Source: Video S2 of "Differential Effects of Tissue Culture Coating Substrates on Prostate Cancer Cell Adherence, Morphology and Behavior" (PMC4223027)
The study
LNCaP cells, a human prostate cancer line derived from a lymph node metastasis, are known to hold only weakly to culture plastic. The authors grow them on uncoated surfaces or on surfaces coated with poly-L-lysine, poly-L-ornithine, fibronectin, laminin or collagen type IV, and measure several aspects of cell behaviour.

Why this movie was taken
It is one of six time-lapse movies, one per surface condition, and shows the poly-L-lysine-coated well; an uncoated well was filmed separately as the control. Cells were seeded in a coated well of a 6-well plate at 15,800 cells per square cm. Single panel, transmitted light in greyscale, no fluorescent marker, 20× objective. The printed clock runs from 0 to about 96 h; 193 frames imply about 30 min per frame, although the methods state one image every 15 min. Scale bar 50 µm.

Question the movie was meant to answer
How do the shape, attachment to the surface and movement of LNCaP cells on poly-L-lysine change, if at all, over four days?

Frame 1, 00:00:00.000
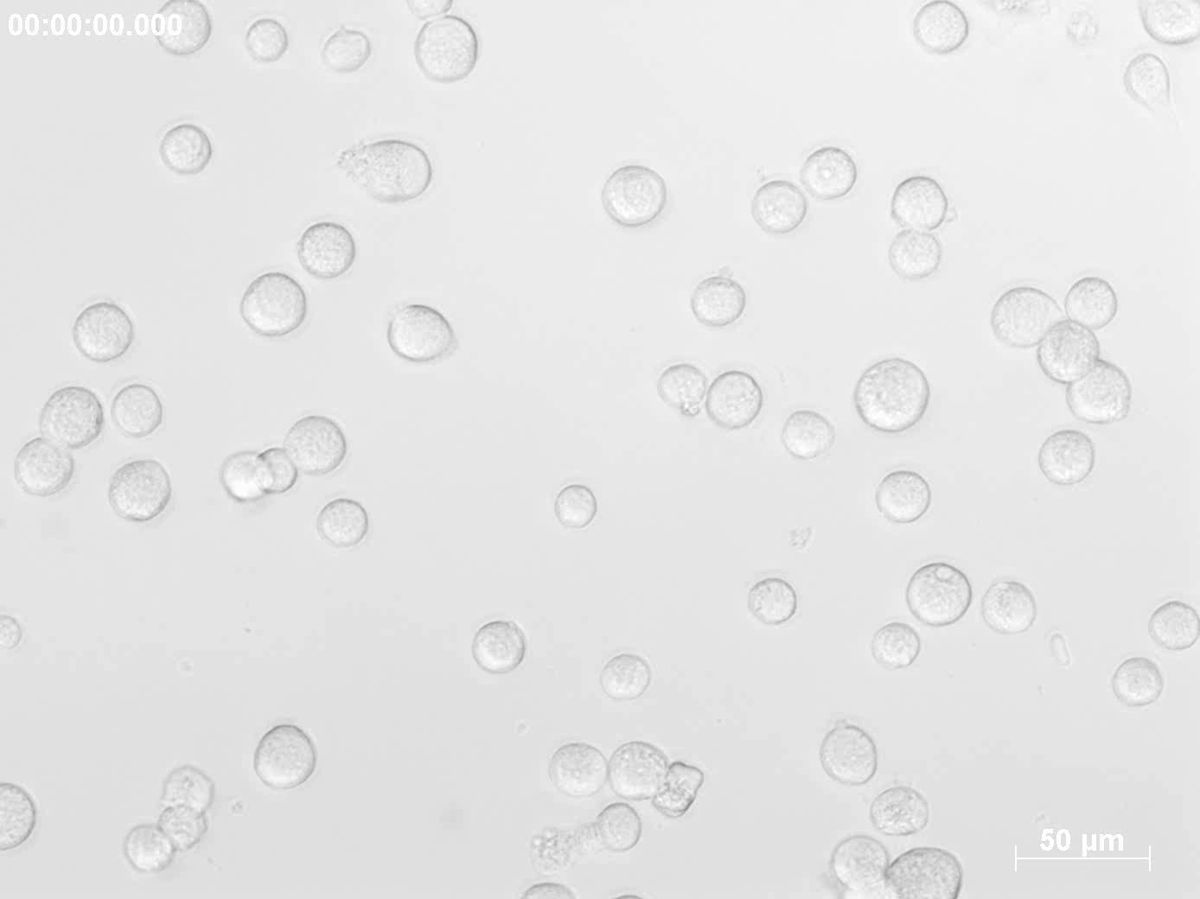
LNCaP cells on poly-L-lysine have to turn passive contact with the well into active adhesion, and at clock zero few show signs of having done so. Almost all are smooth spheres, roughly 15 to 28 µm across, without flattened margins. Cells freshly brought into suspension look like this because the contractile actomyosin cortex rounds them up when no adhesions resist it.

Poly-L-lysine is a polycation that holds the negatively charged cell surface electrostatically. Unlike fibronectin, laminin or collagen IV, it offers no specific integrin ligand. Spreading on it therefore probably depends on integrins binding serum proteins adsorbed to the coating or matrix the cells secrete, after which actin can push out protrusions. LNCaP cells also express E-cadherin, so cell-cell adhesion can compete with their weak hold on the substrate.

A few cells already depart from the sphere: some are teardrop-shaped, and one draws out a thin tail, perhaps early protrusion or incomplete rounding after detachment. Several cells touch in pairs or short chains, which could be chance settling, incomplete dissociation or early adhesion. A crumpled cell and granular fragments suggest some died during handling. One frame cannot show how firmly the round cells are held; the coming hours test whether they stay put, spread, migrate or cluster.

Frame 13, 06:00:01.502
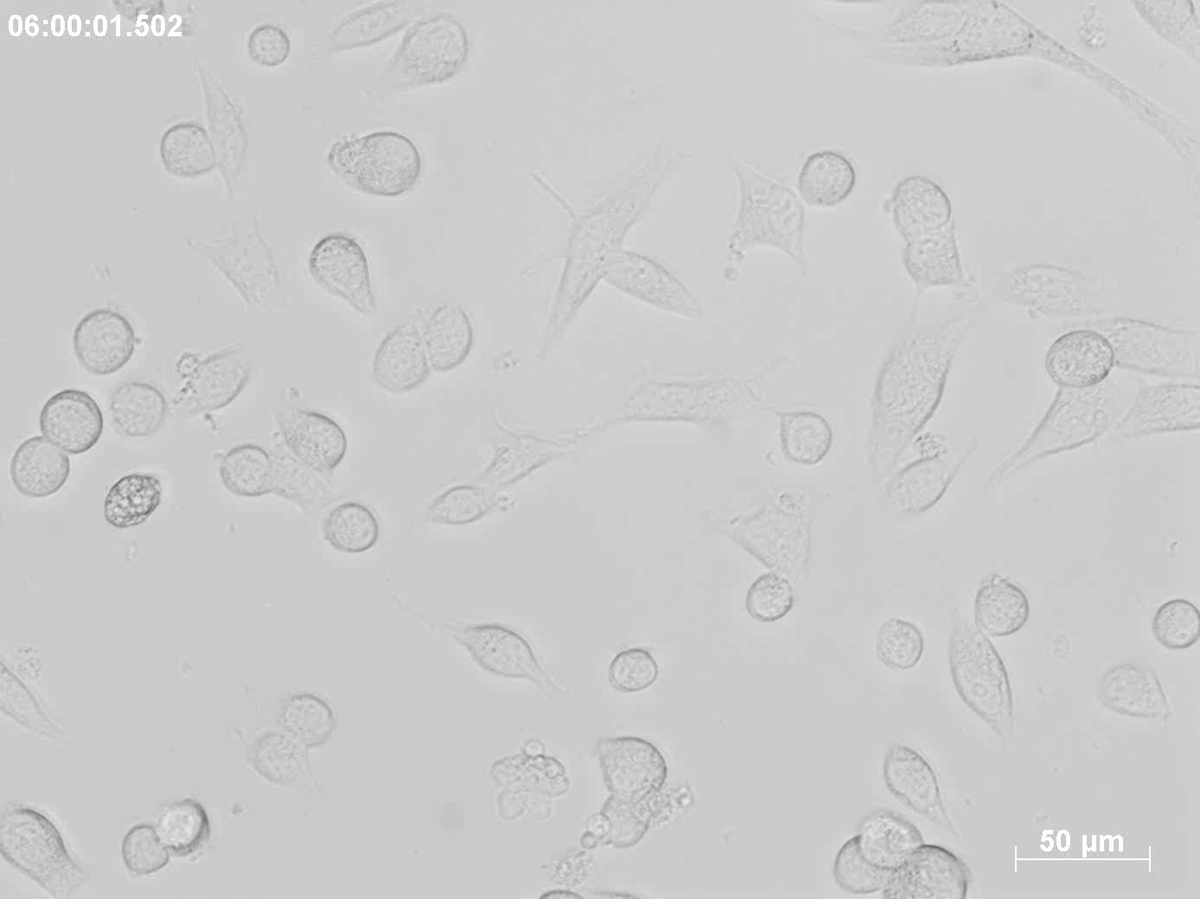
The LNCaP cells are turning contact into active adhesion, each on its own schedule. The largest lone cell elongates within an hour, pushes out a protrusion by 2 h, then flattens into a long spindle. That order fits actin-driven protrusion stabilised by new adhesions, with tension between the ends drawing out the body. Many neighbours are now thin spindles or polygons with fine processes, while others remain round, often near where they settled.

The chain of cells opens between 3 and 4 h as its members spread outward around one still-round cell, so early contacts did not prevent spreading. Displacement so far is mostly extension and short shifts.

Round does not always mean unattached. Three large spheres divide, each giving way to two touching cells at about 3, 3.5 and 5.5 h; the last pair first meets along a narrow, flat interface, as just after cytokinesis. In each pair at least one daughter starts to flatten within an hour, so mitosis does not wait for spreading. Elsewhere, one sphere shrivels and turns granular, suggesting death, and a spread cell rounds up by 5.5 h and throws out large blebs, perhaps early apoptosis or a reversible loosening of membrane from cortex.

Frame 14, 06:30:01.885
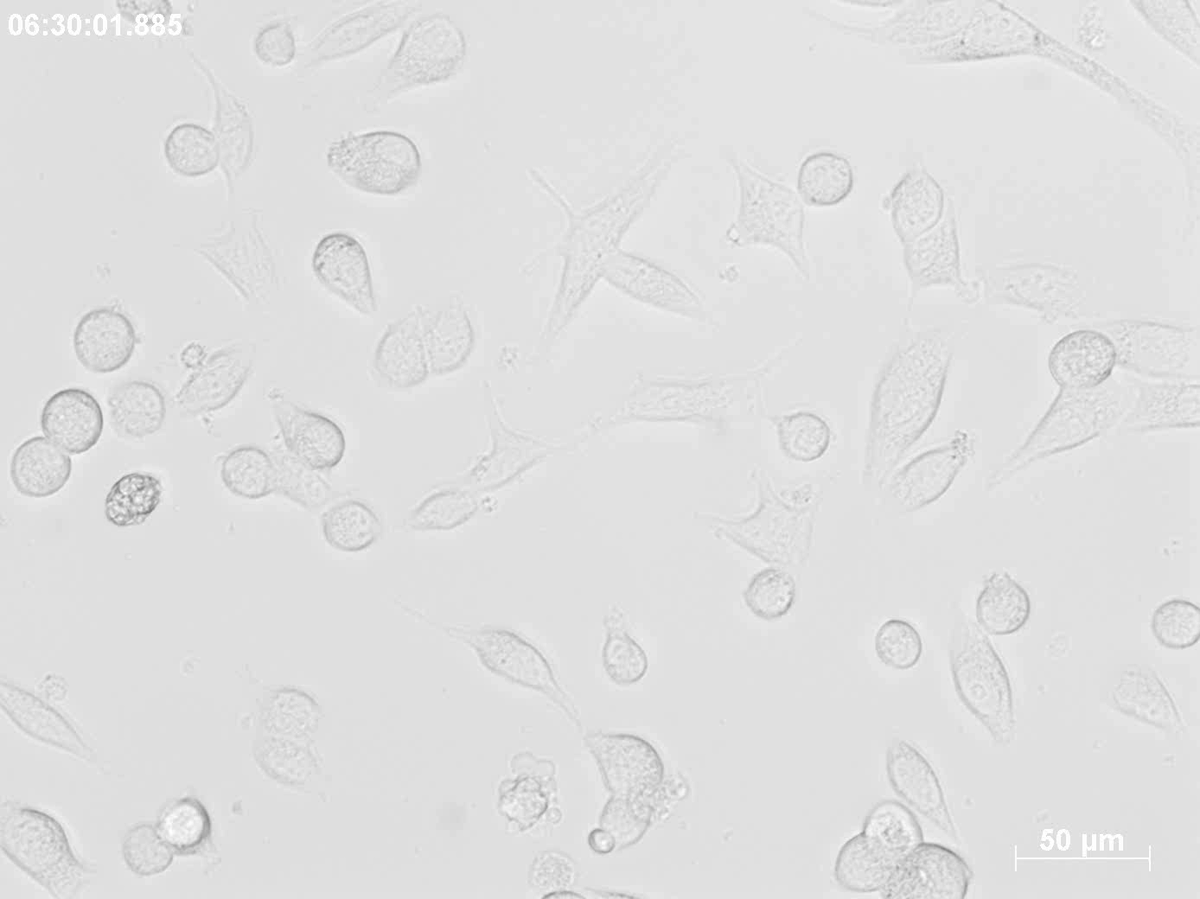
The spreading programme continues cell by cell, and one LNCaP cell shows its first step. A lone sphere near the blebbing cell breaks symmetry within this half hour, pushing out one blunt, knobbly process while its body narrows into a teardrop. Actin protrusion has probably been confined to one side of the cortex, though the process could also be blebs; lasting extension would favour adhesion.

The neighbouring spindle keeps its long, thin tail nearly in place while its other end lengthens and its body shifts by about 5 µm. One end seems anchored as the other advances, so this is still more stretching than migration. Two side-by-side pairs, daughters of the recent divisions, flatten together, their margins fading while nearby spheres keep crisp outlines, so brighter illumination alone does not explain it.

The lobed cell loses its large lobes and contracts into a compact, coarse-textured body with small blebs. That could be apoptosis progressing, or a cell drawing its blebs back in as the cortex re-forms beneath them; fragmentation or smoothing would tell them apart. Several spheres remain unchanged, so contact with the coating alone does not set the timing of spreading.

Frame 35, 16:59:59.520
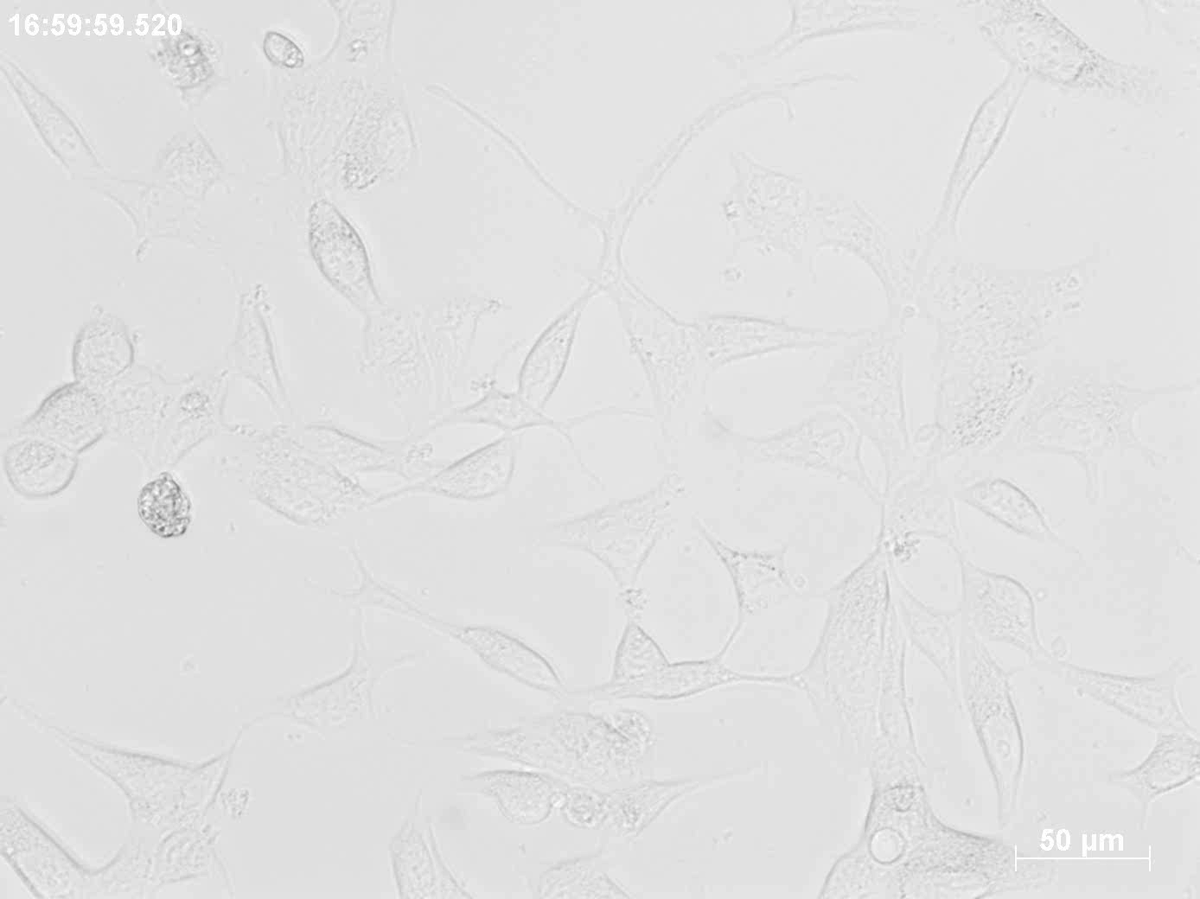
Most LNCaP cells have now completed the shift from rounded to spread and are joining neighbours through slender processes. Many spread between 8 and 12 h. Three touching spheres hold out past 13.5 h, then flatten unevenly and widen their contacts by 17 h, so even late cells retain the machinery to spread. Progressive integrin engagement probably underlies this. One cell divides at about 10.5 h: a swollen, attached cell gives way to two spheres, which flatten or elongate over the next two hours.

The star-shaped group reorganises around a persistent junction: two thin processes reach outward to about 80 and 105 µm as spindle bodies lie on the opposite side. Protrusion, anchorage and tension probably share this work, and E-cadherin may hold the contacts. Such neurite-like shapes alone do not show neuroendocrine differentiation.

The lobed cell is a smooth sphere by 7 h and later spreads, so its blebbing was reversible. The knobbed teardrop becomes two-ended at 7 h, shifts about 38 µm toward its process by 7.5 h and rounds up there, through protrusion or loose drift. It stays round until a neighbour's process reaches it at 15.5 h, then elongates by 16 h, perhaps helped by that contact. The shrivelled granular cell never spreads, consistent with death.

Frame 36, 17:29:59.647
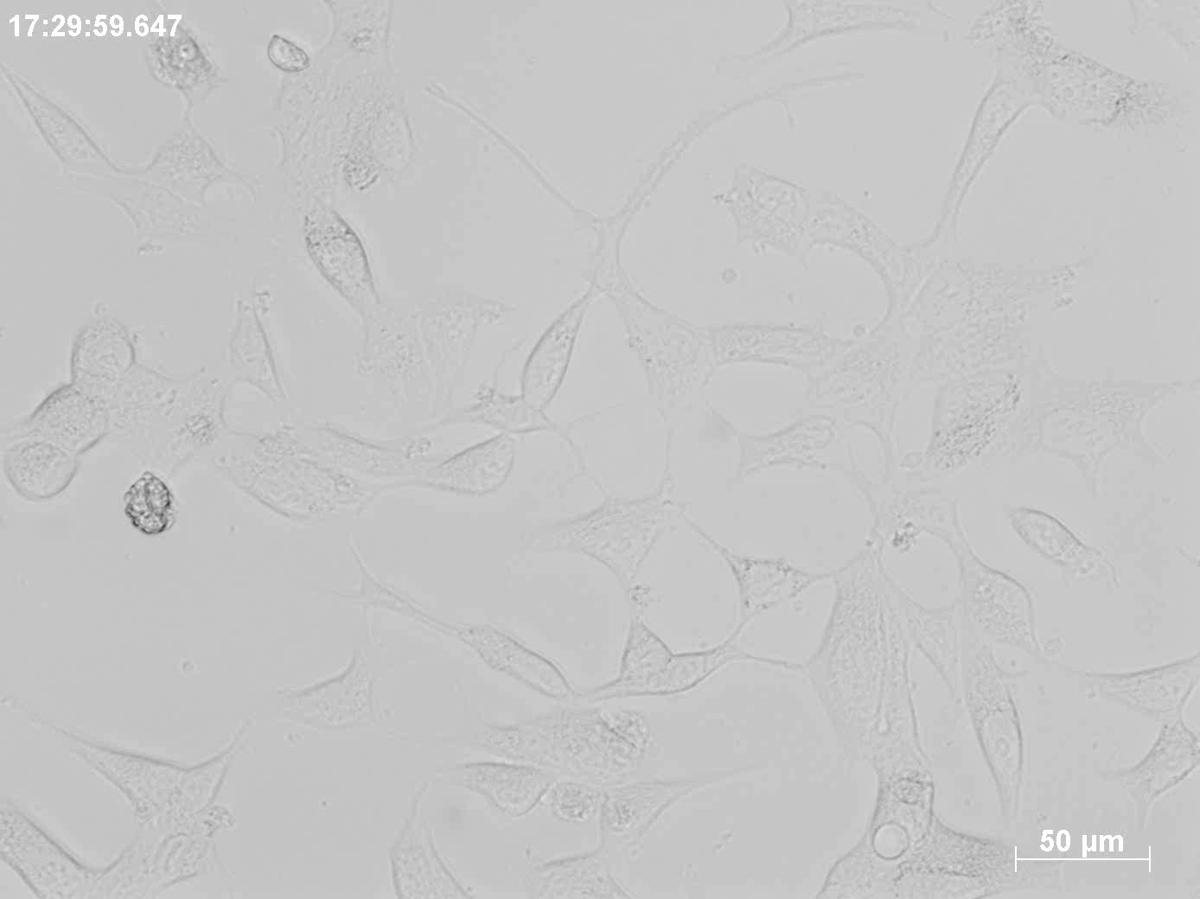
With most LNCaP cells spread, adhesion is now being remodelled in both directions, and at least one spread cell moves bodily. The short spindle beside the star-shaped group's hub shifts its body about 10 µm outward in this half hour, after about 6 µm in the half hour before. Its rear follows more slowly, so stretching contributes, but the whole body is displaced, unlike the anchored spindles seen earlier. Probably rear adhesions are releasing gradually while actomyosin pulls the body forward, so its hold is reversible.

Nearby, a small angular cell extends a process about 15 µm to meet a large, broad neighbour. Another cell withdraws its tapering tail, and the lone triangular cell's links to its neighbours thin, although dimmer illumination may hide fine strands. The long branched processes stay in place, so turnover is local.

The shrivelled granular cell shifts about 6 µm without changing shape, probably drifting as loosely held remains.

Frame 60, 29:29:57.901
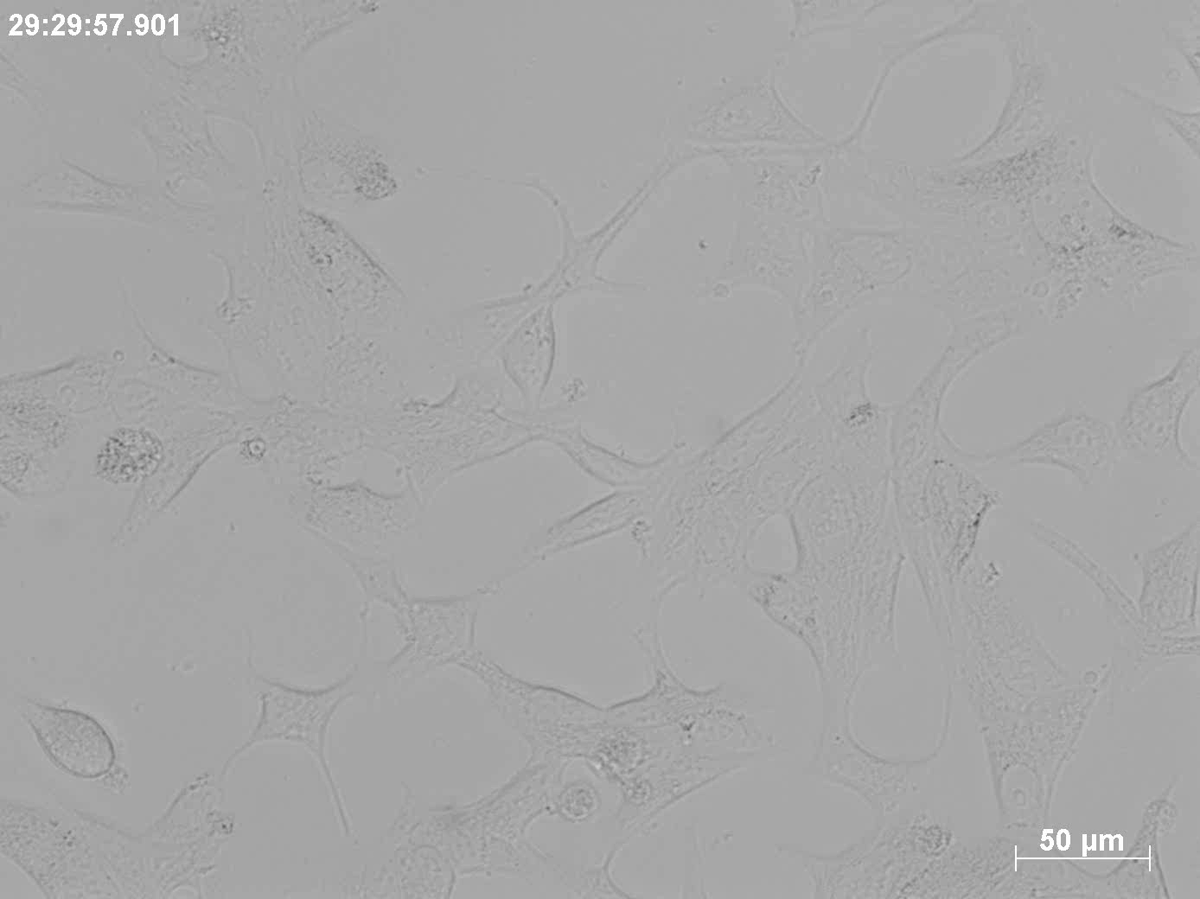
The LNCaP cells have moved from spreading alone to remodelling as a connected network, while cycling cells briefly give up their spread shape and divide. Four spread cells each become a sphere or oval, up to about 39 µm long, and half an hour later two cells stand in its place: at 22.5 h, at 25.5 h and twice at 28 h. The daughters are mostly spread again within another half hour. This is mitotic rounding, division and respreading, so poly-L-lysine does not lock cells flat.

The star-shaped group's long processes last for many hours, then shorten and bend after about 25.5 h. One now meets a spread neighbour, and the hub is broader. The spindle that migrated earlier stays close by, so its movement was a burst. Elsewhere cells align into cords around open spaces, probably through cell-cell adhesion and shared tension.

The three late-spreading cells finish flattening. The shrivelled cell loosens abruptly between 19.5 and 20 h into a wider granular mass without lamellae, perhaps secondary necrosis.

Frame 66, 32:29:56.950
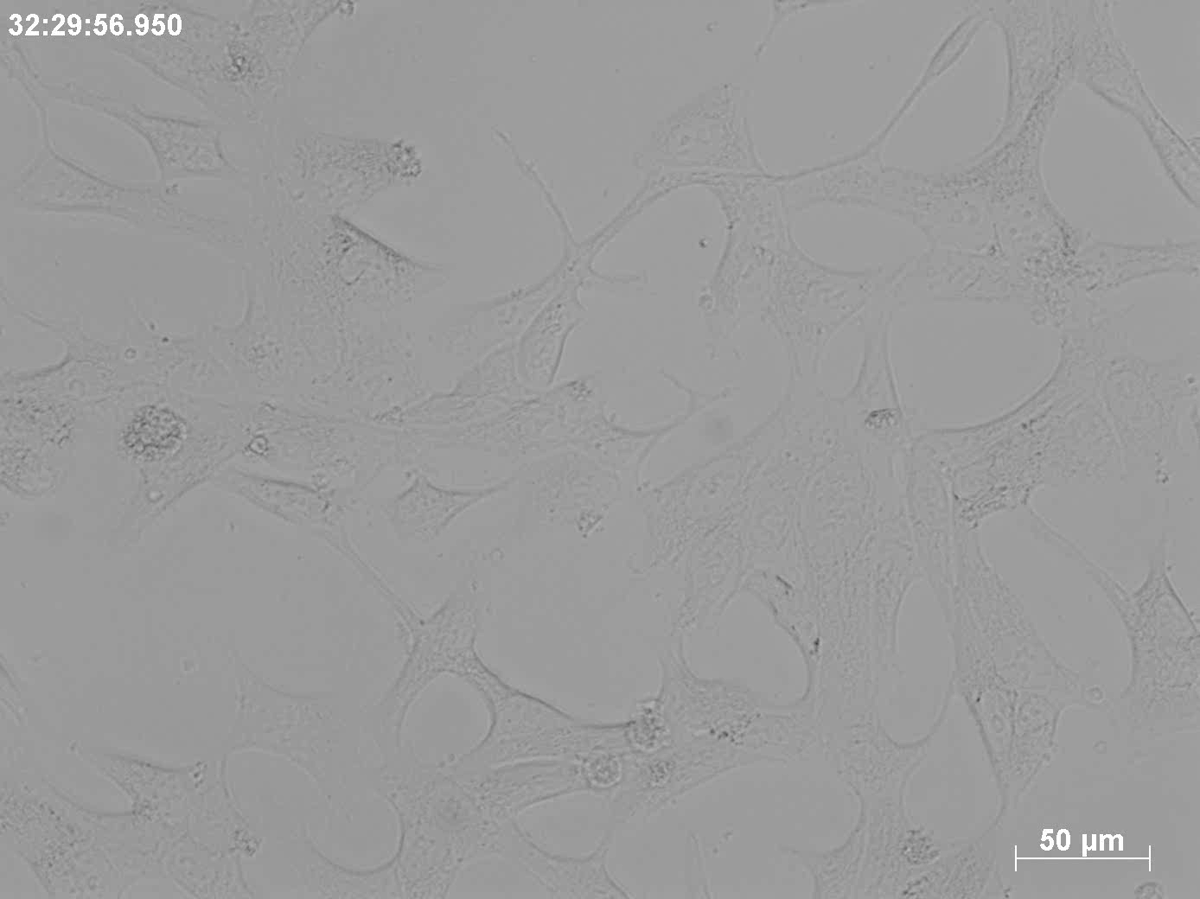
Dividing LNCaP cells let go and reattach within about an hour, while the spread network around them opens and closes its spaces. The lower-left cell bordering the sheet swells at 29.5 h, is a sphere at 30 h and is replaced by elongated, spreading shapes at 30.5 h. A second cell, spread at 30 h, is a sphere about 25 µm across at 30.5 h; two angular cells lie side by side there by 31 h. This one-to-two sequence supports mitosis, though cleavage itself falls between frames. Focal adhesions probably disassemble at mitotic entry and re-form as the daughters spread.

Among the joined cells on the right, one arm swings outward between 29.5 and 31 h. The gap ahead of it fills while the gap behind opens into a rounded space about 60 µm wide. Its smooth, concave border suggests tension carried across cell contacts. The star-shaped group's hub persists, but its curled process straightens, perhaps through renewed extension or pulling.

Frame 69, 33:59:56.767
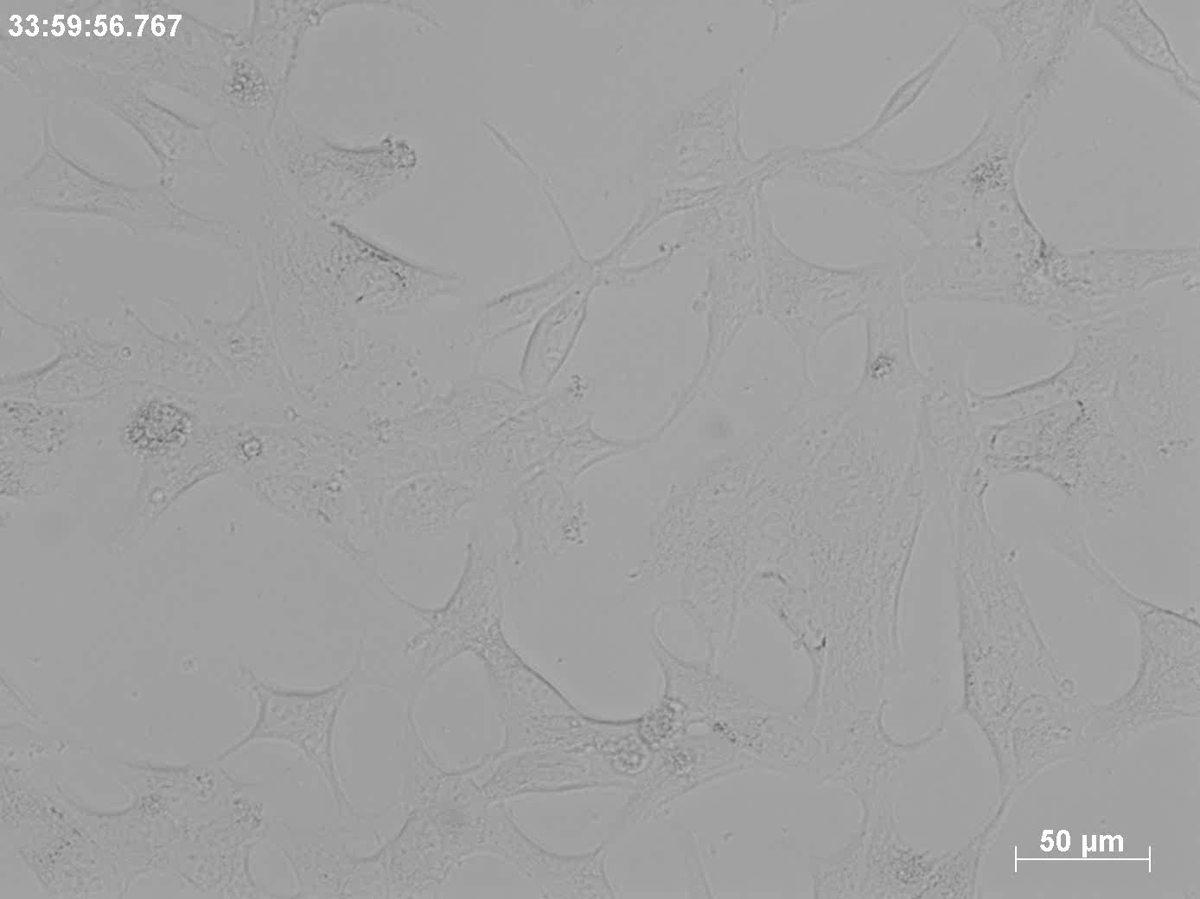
The connected LNCaP cells keep exchanging contacts, gaining bridges in one place while drawing back in another. Below the star-shaped group, the curled process straightens by 33 h; by 33.5 h it appears continuous with a tail descending from the upper cells, closing off an open space. Meeting of two protrusions, perhaps held by E-cadherin, fits this better than one-sided pulling.

The faint, broadly spread cell at the lower left becomes a sharp four-pointed star with concave sides. Actomyosin tension has probably drawn in its edge between adhesions that still hold at the tips, so this is retraction without release. Another small angular cell loses its pointed tail and settles flat against the sheet.

In the arm above the rounded space, scattered granules gather into a compact patch by 33.5 h, perhaps by microtubule-based vesicle transport, though local thickening would look similar. Cells below that space advance roughly 10 µm into it. No new mitotic rounding is evident.

